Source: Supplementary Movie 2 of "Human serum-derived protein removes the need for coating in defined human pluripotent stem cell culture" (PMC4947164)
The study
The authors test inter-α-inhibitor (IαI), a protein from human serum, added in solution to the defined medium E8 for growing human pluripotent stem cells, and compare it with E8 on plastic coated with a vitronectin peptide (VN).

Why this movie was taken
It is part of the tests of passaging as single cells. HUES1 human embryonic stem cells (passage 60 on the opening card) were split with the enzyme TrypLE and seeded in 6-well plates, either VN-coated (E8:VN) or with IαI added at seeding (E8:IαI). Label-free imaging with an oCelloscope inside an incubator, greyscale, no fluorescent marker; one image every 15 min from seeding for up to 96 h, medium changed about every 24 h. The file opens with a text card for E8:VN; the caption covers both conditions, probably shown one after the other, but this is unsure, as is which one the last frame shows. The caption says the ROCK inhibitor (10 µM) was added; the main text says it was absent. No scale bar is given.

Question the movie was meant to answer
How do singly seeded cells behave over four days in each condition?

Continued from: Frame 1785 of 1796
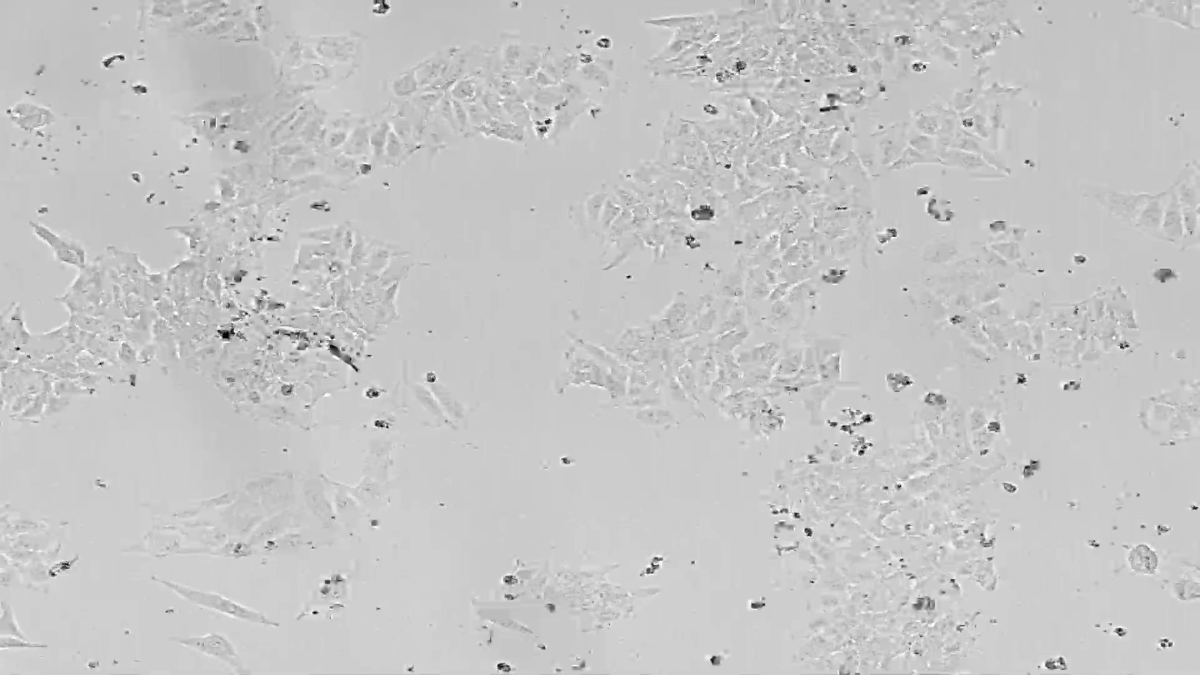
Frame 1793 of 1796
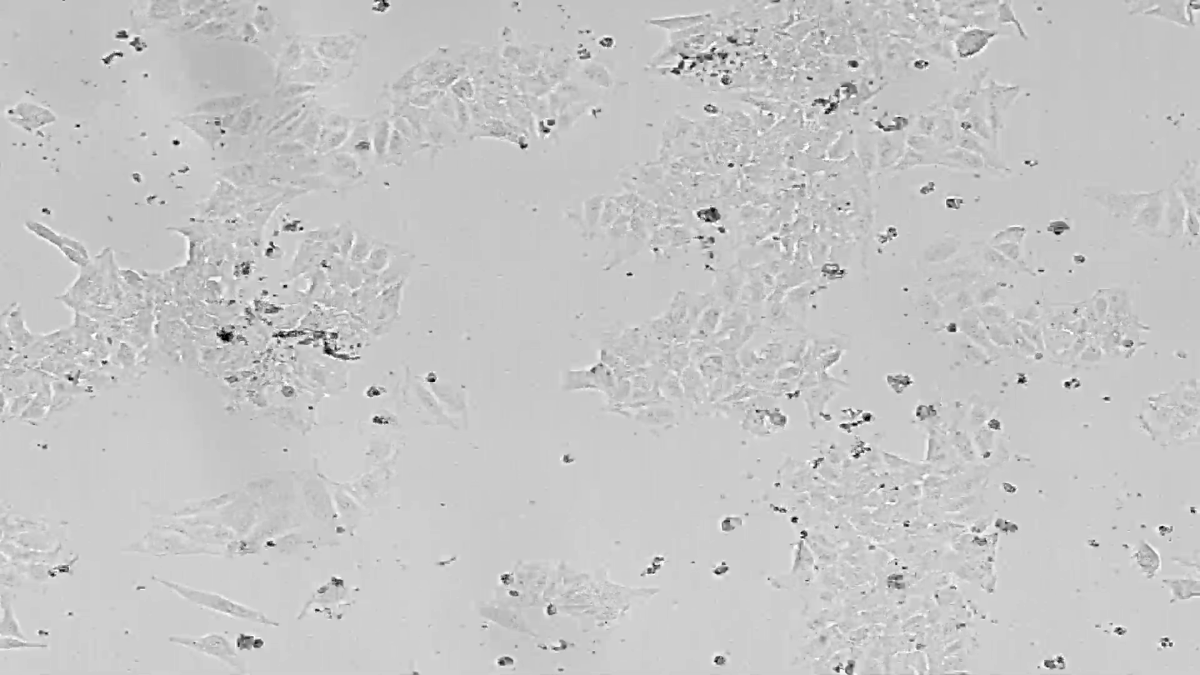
The IαI colonies hold their adhesions and contacts to the end, while individual HUES1 cells keep failing inside them. Sheet margins barely move, as expected over such a short interval, and the two probable daughters low on the left remain spread, so their new adhesions have lasted. In the top colony, however, dark beads multiply in place into a cluster among spread neighbours, which fits fresh apoptotic fragmentation. Nearby, an edge cell thickens into a dark-rimmed body, a sign of retraction that could end in death, division or re-spreading. The streaks along the left colony's seam stay put but break up slightly, favouring trapped remains over active cells.

A rounded, granular cell near the right edge becomes narrow and pointed, perhaps re-anchoring or shrinking. Loose bodies drift freely, one reaching a colony, so a dark body on a sheet is not necessarily a death there.

Overall, IαI appears to support lasting attachment and proliferation despite continuing death, but its mechanism and pluripotency remain untested here.

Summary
TrypLE strips HUES1 cells of E-cadherin contacts and integrin anchorage, so each single cell must grip the substrate before contraction and death overtake it. Times are approximate, assuming an even frame rate after each card.

On vitronectin, many cells died while a minority had spread by about 5 h (frame 109). Most of these had retracted by 12 h (165). Two of the last spindle cells then broke into beads in place at about 16 h (between 202 and 205). The field was nearly empty by 25 h (281), after a probable medium change, and the remains fragmented without forming a colony (to 897).

In IαI, heavy early death also occurred, but some cells had formed broad lamellae by 25 h (1181), and many held through a probable wash (1185). By 51 h they formed small sheets (1409), which gained cells and fused by 77 h (1633). Clustered death began at about 78 h, just before another probable medium change, and peaked after it, around 82 h (1677); neighbours closed over many sites. By 95 h sheets covered roughly half the field, with much plastic still bare (1793).

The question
Singly seeded cells in E8:VN attached briefly, then retracted, died or drifted away, and rebuilt no colony in this field. In E8:IαI, after similar early losses, a minority stayed attached, divided, and rebuilt fused colonies. The movie answers clearly for these fields, and only partly in general. Frames 109, 165, 281 and 897 show the vitronectin failure; 1181, 1185, 1409, 1633 and 1793 show the IαI outcome. In the paper's companion movie, small clumps of the same line did form sheets on E8:VN, so vitronectin itself supports these cells and the failure here goes with seeding as single cells.

Each condition has one field, and sudden shifts interrupt tracking, so survival cannot be counted. In particular, the vitronectin field after about 48 h (477) is a different area from the one before. The conflicting ROCK-inhibitor statements limit the cause we can assign. Mechanism and pluripotency are not tested.

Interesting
First, vitronectin cells spread before retracting (109 to 165), and two that were still attached fragmented where they stood (202 to 205), so maintaining survival or adhesion, rather than first attachment, may be limiting. I am fairly sure of the sequence, not its cause. Adding IαI, blebbistatin or a caspase inhibitor to vitronectin cultures, with focal-adhesion and caspase reporters, would separate contraction from death.

Second, dark beaded clusters appeared inside established IαI colonies, starting shortly before a probable medium change and spreading within one to three hours after it (1633 to 1677). Apoptosis is likely; the trigger is a guess, perhaps spent medium, handling stress, tearing or lost secreted factors. Because some death came first, the medium change cannot be the whole cause. Caspase imaging while varying the timing of medium changes, including sham and conditioned-medium exchanges, would test this.

Third, spindle-shaped cells outside colonies and ragged sheet margins persist to the end (1793). They could be migratory stem cells, immature colony edges or early differentiation. At least two are sisters from one division, which spread as spindles straight away (1677 to 1785). The shapes are clear but their meaning is uncertain. Tracking them, then staining for OCT4, NANOG, E-cadherin and lineage markers, and repeating the stain after another passage, would distinguish these.

